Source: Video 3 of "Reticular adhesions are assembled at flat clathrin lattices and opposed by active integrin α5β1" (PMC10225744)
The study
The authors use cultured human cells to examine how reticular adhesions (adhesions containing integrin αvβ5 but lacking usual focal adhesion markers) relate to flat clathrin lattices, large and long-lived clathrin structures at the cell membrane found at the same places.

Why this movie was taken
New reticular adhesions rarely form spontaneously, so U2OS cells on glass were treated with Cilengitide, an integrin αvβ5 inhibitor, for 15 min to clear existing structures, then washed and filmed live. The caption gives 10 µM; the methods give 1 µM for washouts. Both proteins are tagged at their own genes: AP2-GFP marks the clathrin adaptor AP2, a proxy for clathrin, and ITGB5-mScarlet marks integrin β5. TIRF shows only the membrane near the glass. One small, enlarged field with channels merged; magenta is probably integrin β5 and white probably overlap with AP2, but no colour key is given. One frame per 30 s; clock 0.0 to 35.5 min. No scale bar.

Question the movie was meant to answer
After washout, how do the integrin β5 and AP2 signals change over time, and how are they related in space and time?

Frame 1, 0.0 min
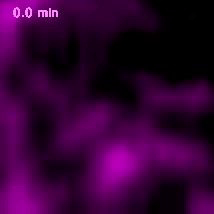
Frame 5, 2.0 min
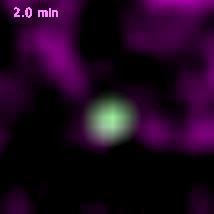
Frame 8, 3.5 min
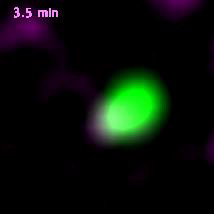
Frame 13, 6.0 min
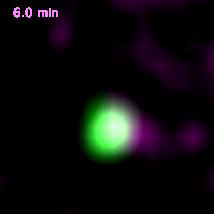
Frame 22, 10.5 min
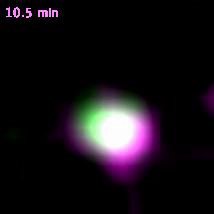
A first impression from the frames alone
The first large coat is nearly integrin-free and collapses; the coat that lasts re-forms toward the flank where β5 overlapped. AP2 is bright with very little β5 at 3.0 min. At 3.5 it is broad, with β5 on one edge only. By 4.0 most AP2 is gone, and the remaining signal lies closer to that β5-positive edge. AP2 then recovers there, and β5 becomes dense by 7.0. This changes the 'AP2 first' reading. The early coat may have been an ordinary pit or an aborted lattice, and the lasting coat may start only once some αvβ5 is present. If so, the 3.5-4 min lag joins two different coats, and integrin selects which piece of coat survives rather than arriving late at a finished lattice. The selection step is inference; drift of a few pixels could mimic the shift.

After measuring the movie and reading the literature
Young clathrin coat flickers before settling on integrin
In the one coat birth followed from the start, integrin β5 was already present when the clathrin adaptor was first faintly visible, and the adaptor then dimmed and regrew first on the integrin-poor side before settling on the integrin spot, so this movie does not show integrin choosing which coat survives.

First, what cannot be tested: whether integrin decides which coats live needs many coats followed from birth, with and without β5, at 1-2 s per frame. Here there is one complete birth, and the only other two-colour movie starts with its coats in place.

The first reader's frames were read correctly. At 3.0 min AP2 is bright and β5 faint; at 3.5 β5 sits on one side; at 4.0 AP2 has dropped to 0.37x while β5 holds at 0.86x. The remnant is nearer β5, and the far half lost more.

Two things break the story built on them. The coat did not begin without integrin: at 1.5 min a β5 focus is present just as AP2 becomes faintly detectable, and at 2.0 AP2 is bright on it. I cannot say β5 came first here; equally bright β5 haze appears earlier, and only 1 of 20 such peaks gained AP2. And at 4.5 min, a frame missing from the stills, AP2 regrew on the far side while the near side shrank; only at 5.0 did the balance flip, after which AP2 stayed on the β5 site. This holds for 5 of 5 ways of placing the split.

Nor is the dip peculiar to a young, integrin-poor coat. Of 7 AP2 dips in the movie, 4 leave β5 nearly unchanged, 3 of them on the later β5-rich coat; in Video 4 it is 7 of 8. A second coat at the upper left overlapped β5, lasted about 4.5 min and vanished while β5 stayed. One case is weak, and it is cut by the field edge, but it speaks against overlap being enough.

My preferred account, at about even odds, is ordinary: a focus and coat appear together, part of the coat turns over or buds beside it, and a durable coat settles on the focus. A single fluctuating coat is the main rival. Scission, a second pit and anchoring are all inferred. Clipped display and imperfect registration limit every number.

The paper shows this event in Fig 5A but skips the critical minutes, and Fig 5B averages 16 births with β5 rising before AP2. Fig S2 already shows that β5 loss reduces long-lived coats, and reviewers and authors discussed order and mutual dependence. The nearest outside result I opened is frustrated endocytosis, where bound αvβ5 stalls budding; partial loss with a persisting host coat is common. What remains new is one undescribed flicker during a birth.

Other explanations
1. First reader's selection model: about 10%. The test it needs, survival of many coats with and without early β5, cannot be run here. For: lasting AP2 ends on the early β5 site; the far half lost more at 4.0; near-β5 AP2 doubles from 4.5 to 5.0. Population support for the general idea that β5 is needed for long-lived coats is in Fig S2B,C. Against: β5 was there when AP2 first appeared; the near half also halved; regrowth was first on the far side; and the one other coat that could be checked here, at upper left, overlapped β5 (β5 max 172, 96, 173 at 20.0-21.0 min; AP2 from 21.5 to 26.0) yet was gone at 26.5 while β5 stayed (max 143). That is 1 of 1 β5-overlapping coats lost; it is cut by the field edge and clock.
2. One continuous coat with ordinary AP2 fluctuation, jitter and clipping: about 35%. For: 4 of 7 dips here and 7 of 8 in V4 are AP2-only. Against: the NE-to-SW swap from 4.5 to 5.0.
3. Defocus or lamp flicker for the 4.0 drop: about 5%. For: 3 of 7 dips do affect both channels. Against: β5 fell only 14%.
4. Drift or misregistration: may add several pixels; not excluded. Against as sole cause: the β5 offset changes side over time, and AP2 near and far from the contemporaneous β5 centre also change oppositely from 4.5 to 5.0.

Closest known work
Nearest: PMC6148028 Baschieri 2018 (passages opened): αvβ5 bound to substrate stalls budding and makes coats long-lived; Cilengitide makes coats dynamic and plaques shed pit-like dots. Same: αvβ5 stabilises coats. Differs: drug addition, not birth after washout.
PMC10225744, source (opened): same event, co-dependence, and average β5 rise before AP2; lacks the dip and regrowth.
PMC3062526 Taylor 2011 (passages opened): about 50% of scissions leave the host coat in place; no integrin.
PMC5511353 Leyton-Puig 2017 (passages opened): plaques fluctuate quickly in shape and density; pits on or near plaques.
PMC10920918 Lukas 2024 (passages opened): long-lived β5 with shorter-lived clathrin in adhesion networks.
PMC8850434 (passages opened): β5 needed for EGF-driven lattice growth.
PMC4846324, PMC6781453 and PMC7192580: search listing only, leads.
Left as new: one description of AP2 loss and off-side regrowth during a birth, without a tested cause.

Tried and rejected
Rejected: 'β5 precedes AP2 in this event' (my first draft), since faint AP2 shares the 1.5 min frame and only 1 of 20 bright β5 peaks gained AP2. Rejected: centroid shift toward β5 as evidence, since it is within ordinary jitter. Inconclusive: background registration, drop direction 5 of 7, two-spot fits after frame 12 (clipping). Split-position check held 5 of 5. The photometry does find both-channel dips (3 of 7), so β5 holding at 4.0 is informative. No distances in µm are given, as the Fig 5A bar looks inconsistent with a spot-sized coat.

